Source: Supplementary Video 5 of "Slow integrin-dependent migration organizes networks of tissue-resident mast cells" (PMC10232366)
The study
The authors ask how mast cells, long-lived tissue-resident immune cells, move and position themselves, and what part integrin adhesion receptors play. They compare normal mouse mast cells with cells lacking talin-1 (Tln1), a protein that binds integrin tails, activates integrins and couples them to actin, in culture and in ear skin.

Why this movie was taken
It is part of the tests in confined spaces, where some cell types can switch to adhesion-free movement. Mast cells grown from mouse bone marrow were loaded into fibronectin-coated PDMS microchannels, 10 µm × 10 µm in cross-section, and incubated for about 4 h before imaging. Left panel: WT (littermate control). Right panel: Tln1−/−. Each panel stacks ten selected channels; the paired dark horizontal lines are in the channel images. Phase contrast brightfield, no fluorescent marker; grey level does not report a molecule. Time-lapse over 100 min; no running clock or scale bar; frame interval not given.

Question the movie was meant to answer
How do mast cells with and without talin-1 behave inside narrow channels over this period?

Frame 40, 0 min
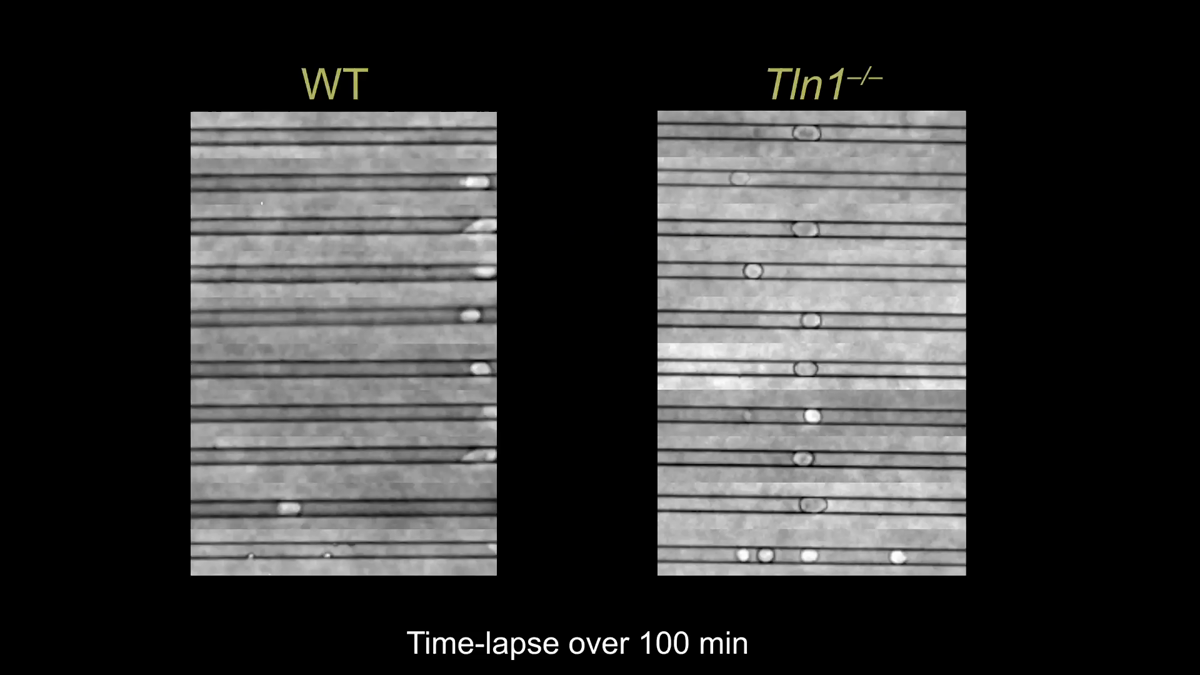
Mast cells are granule-filled tissue immune cells that, in other work, move slowly and lean heavily on integrins. Inside such a cell, talin-1 binds integrin tails, switches the receptors to their ligand-gripping state and ties them to actin, so that actin flow and myosin contraction can pull the body along fibronectin. Some leukocytes, such as dendritic cells and neutrophils, can do without this grip when confined: they push or rub against walls and convert actin flow into movement through friction. A 10 µm channel offers walls on every side, so it tests whether mast cells have that fallback once talin-1 is gone.

At the start, most WT cells sit near one end of the imaged stretch, some only partly in view, and two taper into a wedge pointing along the empty channel, which suggests a spread, polarized front on the wall. The Tln1−/− cells lie mid-channel as smooth spheres or short plugs without an evident front. Several span the full width, so they do touch the walls; their roundness probably reflects weak adhesion, although squeezing alone can make a plug. Because these channels were selected, starting positions say nothing yet about motility, and one frame cannot show who moves.

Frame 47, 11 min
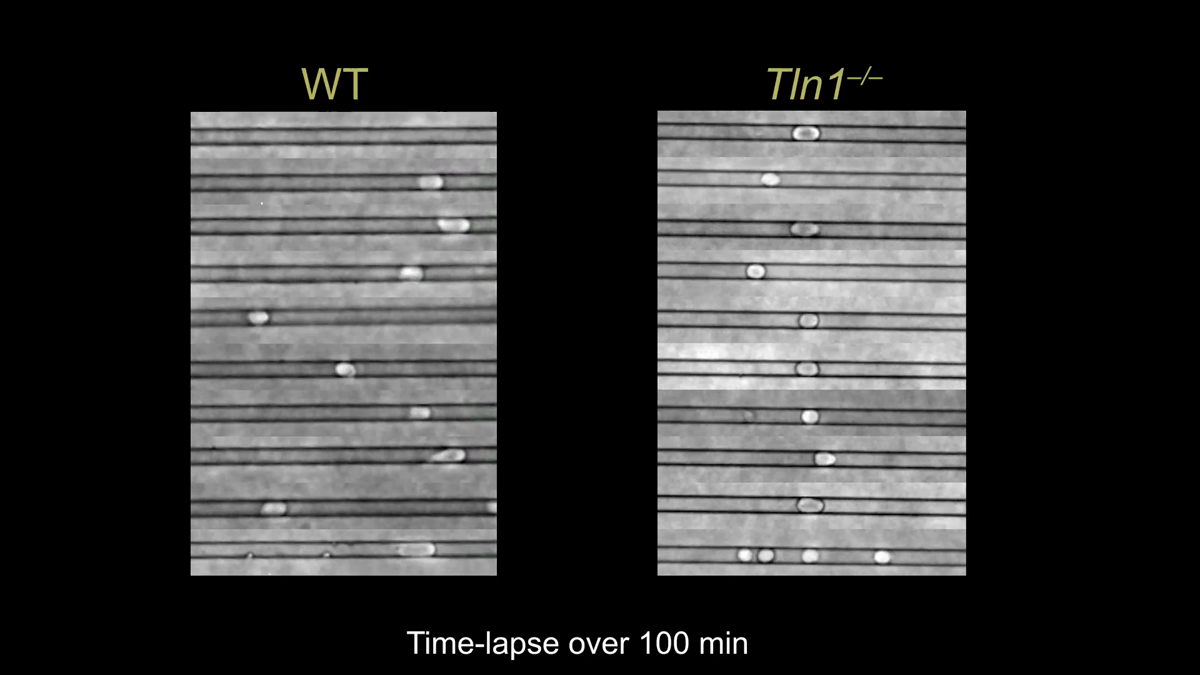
The WT mast cells are migrating: almost all advance away from the end where they began, and another fills its channel after coming into view. Taking the channel width as 10 µm, the fastest covers about 140 µm, another about 90 µm and most others 20–40 µm, so speed varies widely. One wedge-shaped cell keeps a thin tail on the wall while its body advances, then loses it by 11 min, as expected when contraction pulls a rear adhesion free. This supports integrin-talin traction, with the front gripping and the rear letting go. The two fastest cells stay compact, so their grip is probably brief; flow could contribute, although the unequal speeds argue against uniform drift.

Most Tln1−/− cells stay in place despite touching the walls, so confinement has not rescued them so far. Two shift 15–20 µm one way and a third about 10 µm the other way while its channel neighbours barely move; this could be weak residual motility or passive displacement.

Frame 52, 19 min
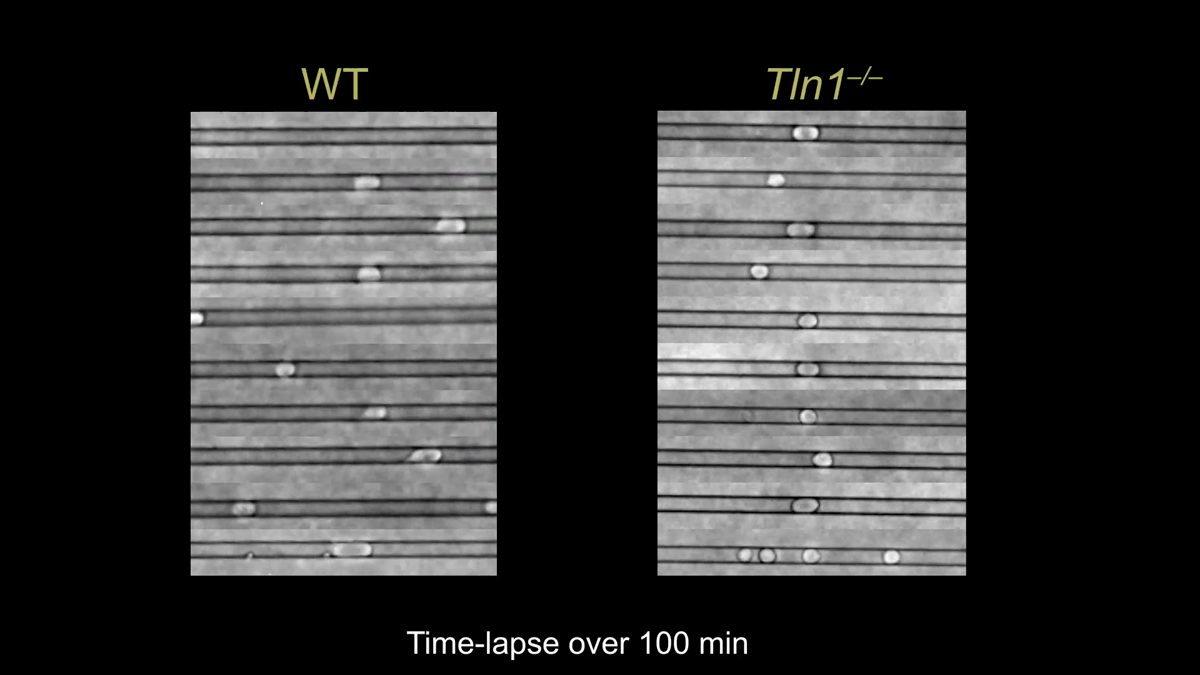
The WT mast cells keep migrating persistently in one direction, most advancing about 15–40 µm in 8 min, with the faster ones averaging about 5 µm/min; the leading cell is now leaving the imaged stretch. In the lowest channel, a blunt plug stretches out a tapering rear tail on one wall, retracts it within minutes and goes on advancing, a second sign that the front pulls while contraction frees a lagging rear attachment. One spread cell barely moves, so gripping the wall does not by itself guarantee progress; its rear may release too slowly. Flow now looks less likely, because one WT cell advances about 20 µm while a second in the same channel stays at the edge, although that cell could be firmly stuck.

Most Tln1−/− cells remain parked, with net shifts of at most about 6 µm, in both directions. One small cell is not inert: it moves about 10 µm by 17 min and then gives most of it back, and at 14 min it bulges into two rounded lobes that are gone in the next frame. This bleb-like change suggests a working, contractile cortex. What it lacks is probably a hold on the wall, so wall contact alone still has not provided an effective adhesion-free mode.

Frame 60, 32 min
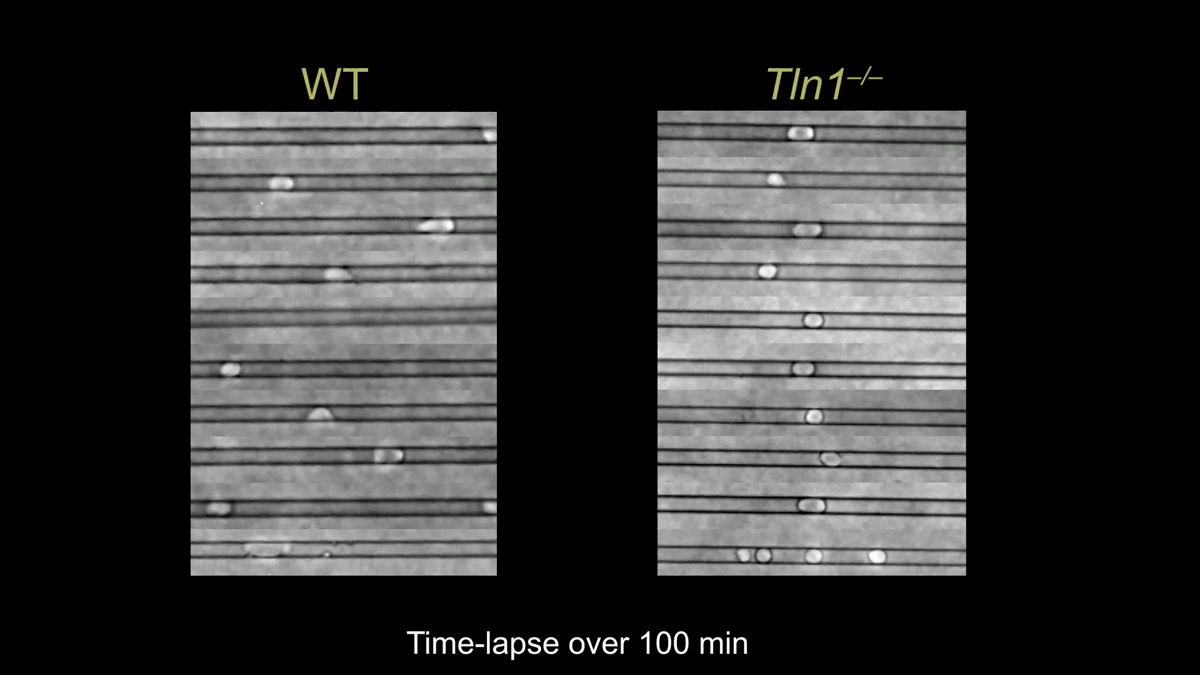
The WT mast cells keep travelling the same way, but individually they alternate between bursts and slow phases, as expected if they must repeatedly build front grip and break rear grip. Two cells in separate channels cover about 60 µm in 13 min. Another pauses, gains roughly 25 µm within about 3 min, then slows and briefly slips back. One cell that led with a wedge along one wall rounds up into a full-width plug as it advances, probably as contraction draws the body into the gripped front. Another now drags a tapered tail along the wall. The lowest cell again extends and retracts one, speeds ahead until 29 min, then backs up by 10–15 µm as it flattens to low contrast, so its front has probably lost its hold or its lead. The spread, slow cell gains only about 10 µm, so it is slow rather than stuck. A new cell enters the top channel.

Most Tln1−/− cells remain rounded and parked, with net shifts under 6 µm, and those sharing a channel move in opposite directions, the largest by about 10 µm. This resembles jostling or undirected shape change, still without an effective adhesion-free mode.

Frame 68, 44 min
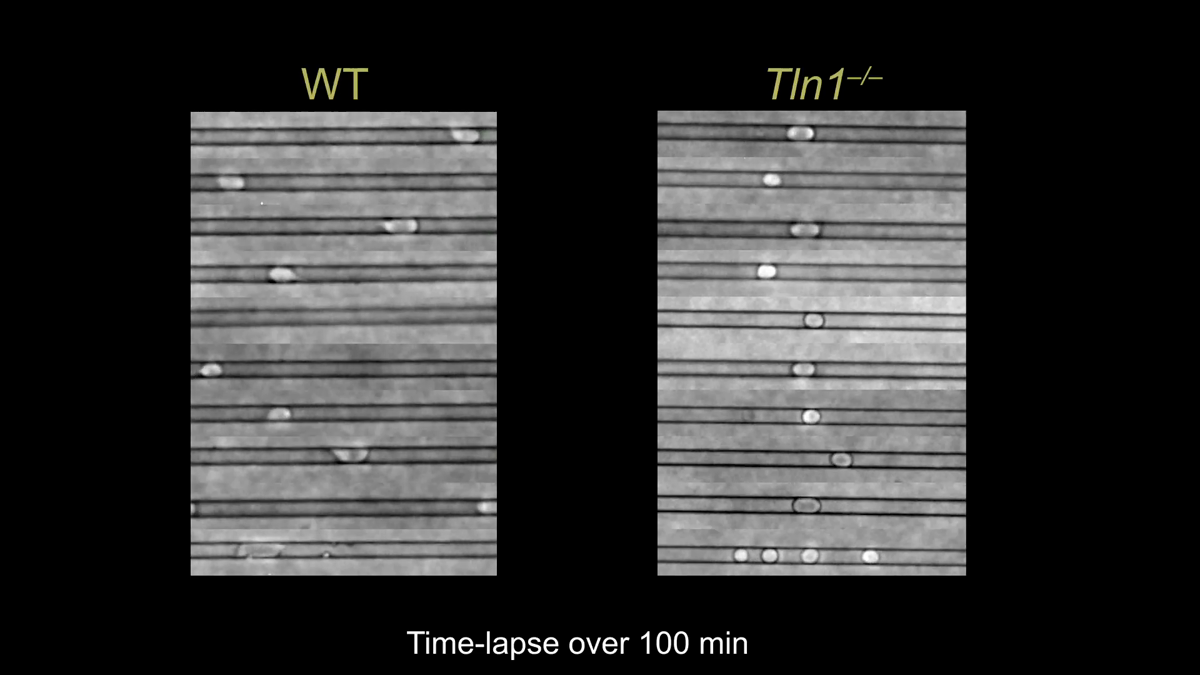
The WT mast cells keep crawling in the same overall direction, most gaining roughly 15–35 µm in 12 min, and their grip cycle now repeats within single cells. One loses its rear tail by 33 min, travels as a compact plug, then draws out a new tail along the wall by 43 min and has shortened it a minute later. Another rounds its wedge-shaped front into a plug and pushes a wedge forward again, consistent with front attachment renewing while contraction brings up the body.

One WT cell surges about 20 µm or more within about 2 min and slips out of view; by 43 min a cell appears at that exit and moves back inward. If it is the same cell, it reversed its polarity. Either way, opposing movement further weakens uniform flow as an explanation, although flow may differ between channels.

The Tln1−/− cells shift at most about 6–7 µm, in both directions, without tails or leading wedges. Without talin-1, wall contact still yields no sustained traction.

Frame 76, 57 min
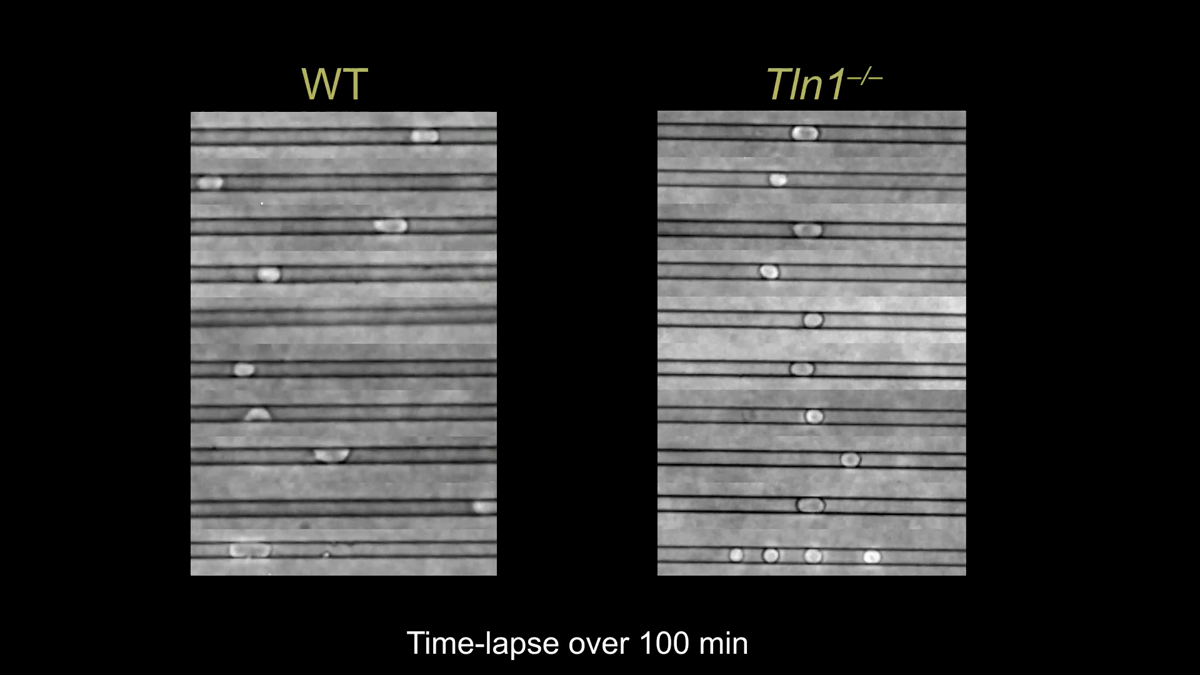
The WT mast cells keep crawling, but some now change direction, so their front-rear polarity is not fixed. In one channel a cell slips out of view, reappears at the same exit by 49 min, disappears again, then between 52 and 57 min travels about 30 µm inward against the common direction. It is probably one cell hesitating and then repolarizing. Another cell slips back about 10 µm, then resumes its course.

The top cell gains about 24 µm, extending a wedge along the wall and gathering into a compact plug, another turn of the grip-and-pull cycle; most others gain 6–15 µm. Two of these are domed against a single side wall with a gap opposite, yet still advance. Bracing between the side walls is therefore not required, which favours adhesive traction, although floor and ceiling contacts are hidden.

Most Tln1−/− cells stay rounded and end within 4 µm of their previous position, the largest net shift about 6 µm. One small cell bulges out a rounded lobe at 46 min, shifts several micrometres away from it and is back by 49 min: again shape change without lasting travel, so still no sustained migration.

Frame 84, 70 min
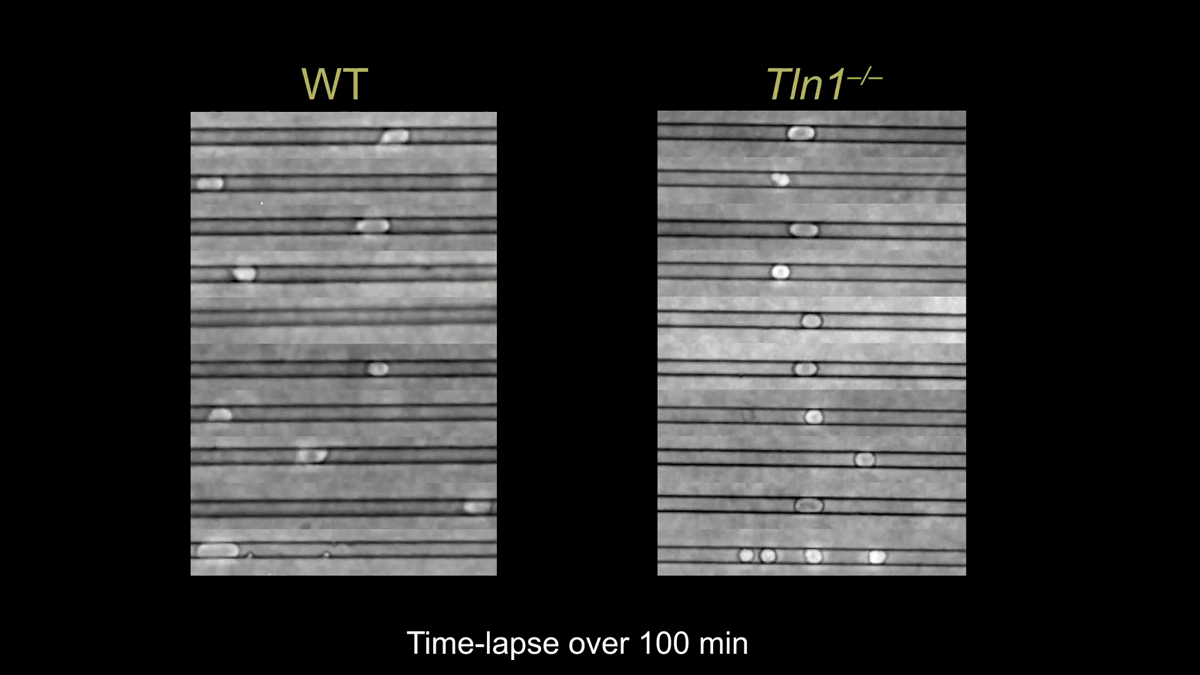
Most WT mast cells keep crawling by integrin-compatible traction, gaining about 10–25 µm in the common direction. The top cell pushes a wedge along one side wall as it advances. A domed cell stays against one wall and covers over 20 µm, briefly thinning at its front, so bracing between side walls remains unnecessary. The cell near one exit makes no net progress, and a newcomer enters another channel only briefly before withdrawing.

The cell moving against the others behaves differently. It slips back slightly, jumps about 70 µm between 59 and 63 min, slips back about 10 µm by 65 min, then continues, netting about 95 µm while compact, without a clear wedge or tail. At its fastest it covers over 15 µm/min, several times the pace of the crawling cells around it. That makes repolarization alone a less secure reading: loose, intermittent grip or local flow could also produce this motion.

Most Tln1−/− cells remain rounded and parked. The largest mover shifts about 16 µm by 68 min, then partly returns, netting about 10 µm. Another small cell splits into two rounded lobes at 70 min while hardly shifting, so its cortex can still deform the cell. Occasional displacement and shape change still do not become persistent migration.

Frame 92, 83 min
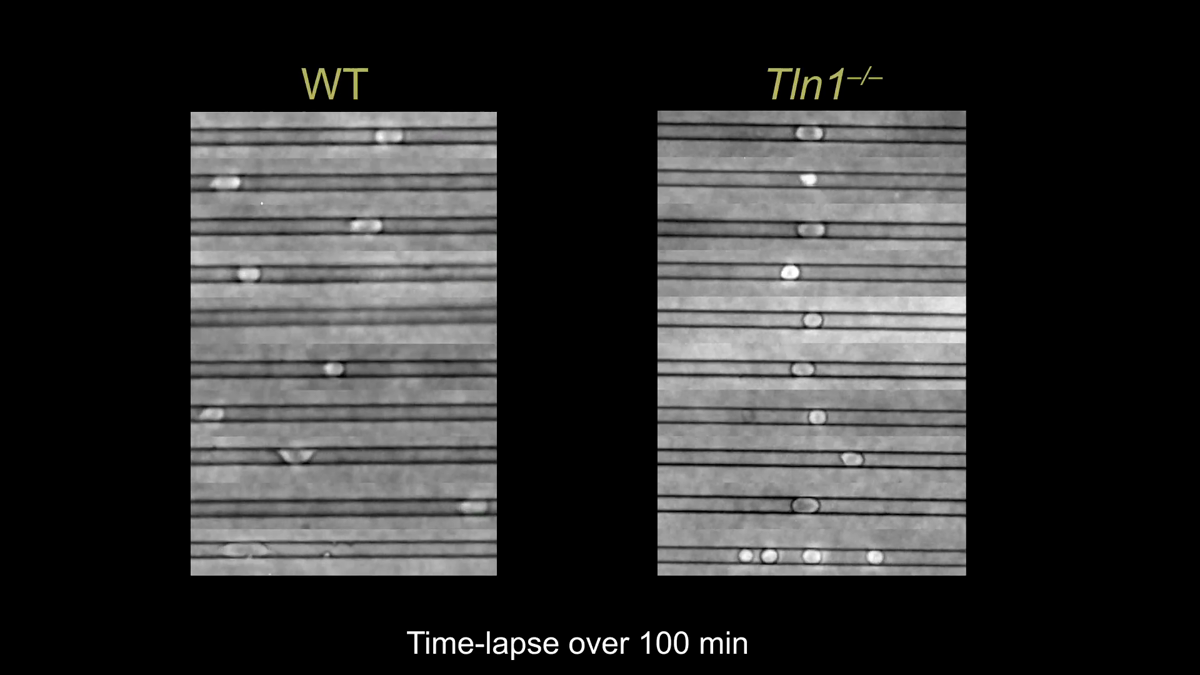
The WT mast cells remain motile, but their shared direction breaks down. The cell that had stalled near the exit turns round and moves about 10 µm back toward its starting end, nearly all after 76 min, and the lowest cell also retreats, by nearly 20 µm, while flattening to low contrast. The top cell withdraws its front wedge by 76 min and stalls. Another retreats about 10 µm until 76 min, pushes a wedge out in its original direction by 79 min and regains the ground, as expected if front attachment is lost and then rebuilt. A neighbour stretches a wedge ahead along one wall, slips back about 10 µm between 75 and 76 min and gathers into a plug by 83 min, probably a front grip that failed. A domed cell keeps moving in the common direction by about 10 µm although it now has a tip at each end, as if two fronts pull on it at once.

The opposing cell stops at about 73 min and reverses: it returns to the common direction, mainly in a jump of about 35 µm between 78 and 81 min. Loose grip or local flow remains possible.

Most Tln1−/− cells stay rounded within about 7 µm, but one that begins the interval two-lobed moves steadily about 20 µm, rivalling this interval's WT cells; an earlier mover drifts back about 10 µm. Talin-1 loss therefore does not abolish displacement; residual motility and passive drift cannot be separated here.

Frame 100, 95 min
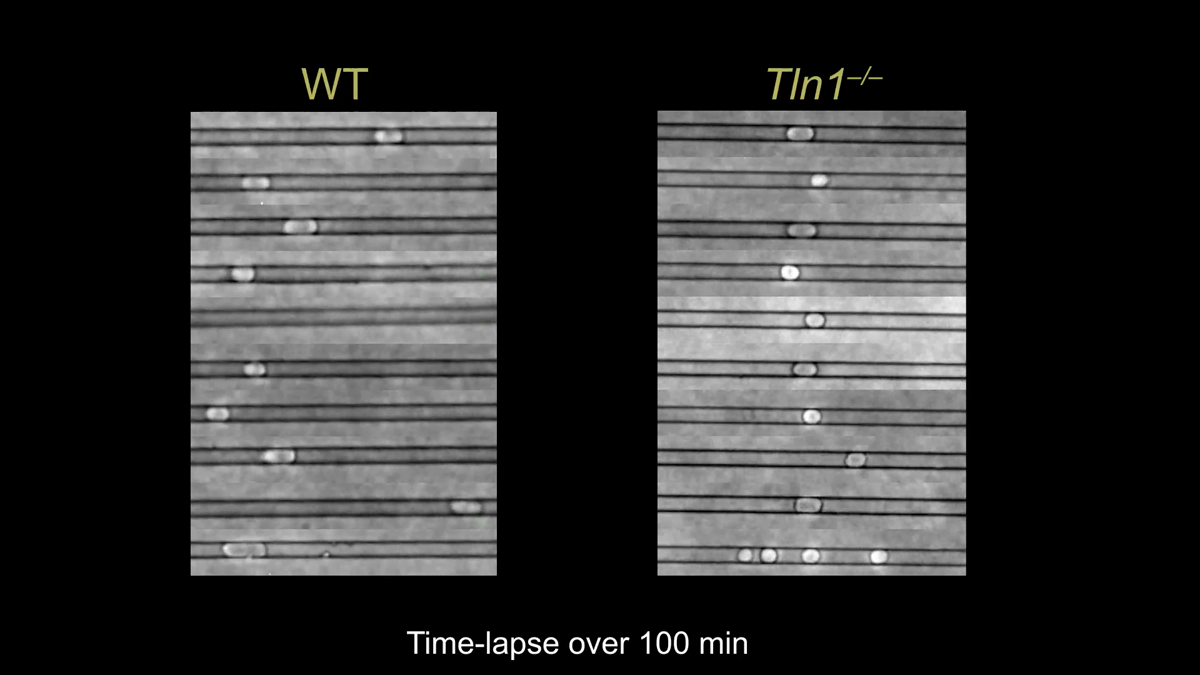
The WT mast cells move in bursts, now in both directions along different channels. One stays almost still until 84 min, jumps about 30 µm by 87 min in the common direction, then holds a tapered front along one wall before gathering into a full-width plug; it nets about 45 µm. That shape sequence fits a gripped front with contraction pulling up the body. Another waits until 89 min, then travels about 55 µm in 6 min the same way while compact, so brief grip or local flow cannot be told apart there. A third, which has turned round, withdraws the taper behind it and gains about 20 µm toward its starting end.

The two-tipped cell becomes a plug and moves about 10 µm on in the common direction, as if the leading front won. About half the WT cells shift 5 µm or less, although some still change shape, so pausing is part of normal behaviour.

Every Tln1−/− cell stays within about 7 µm, in both directions. The one that had moved about 20 µm goes on the same way, but only by about 6 µm, so its drift slows rather than stops. That leaves weak residual motility open alongside passive drift; nothing here reveals the cause.

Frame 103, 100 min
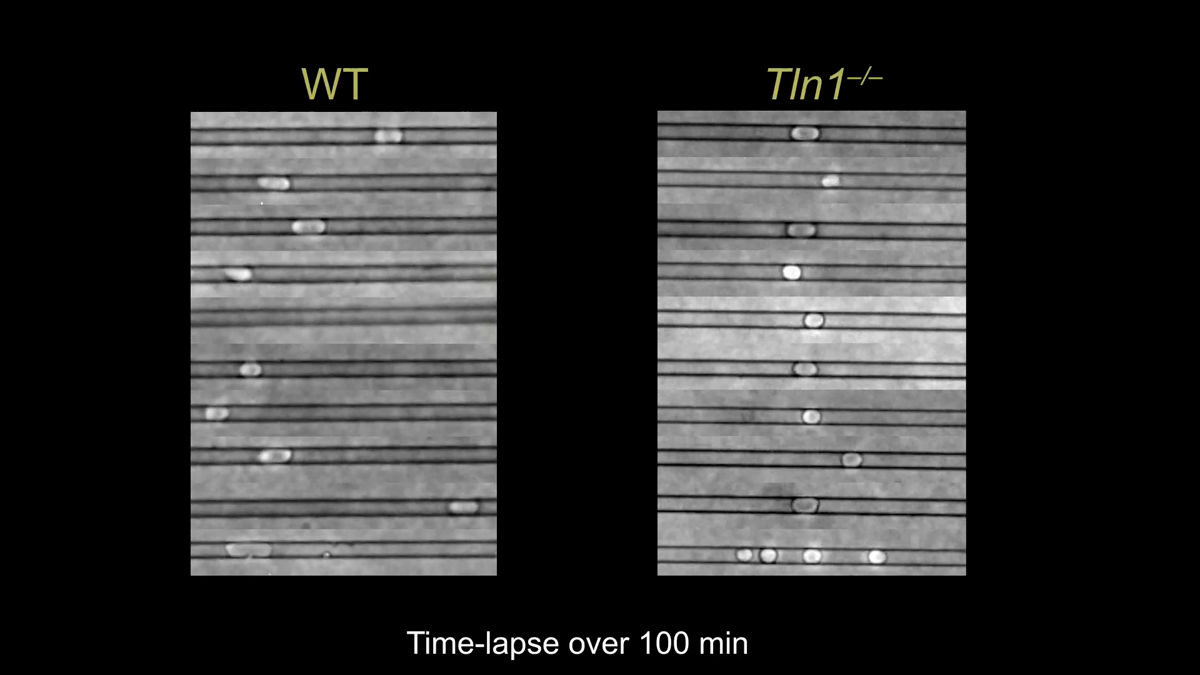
The WT mast cells still alternate between gripping, pulling and pausing. The cell that turned round gains about 11 µm toward its starting end, mostly after 97 min, and lengthens as it moves, as expected when the front moves ahead of the rear. A second gains about 5 µm. Another changes from a plug into a wedge tapering along one wall in its original direction of travel, away from its starting end, but its body shifts only about 3 µm, so this is probably a new front that has not yet pulled the body along. A compact cell slips back about 9 µm toward its starting end, then returns about 11 µm within two minutes, which fits weak, reversible grip or local flow. The rest barely move.

Most Tln1−/− cells remain rounded and nearly all stay within 3 µm; the drifting one shifts about 8 µm further the same way, mostly by 97 min, and is briefly drawn out to a point behind, possibly a weak tail. Over 100 min, confinement has not restored effective migration without talin-1. This supports talin-dependent integrin traction as the main drive in these channels, although adhesion itself was not imaged and flow may explain some jumps.

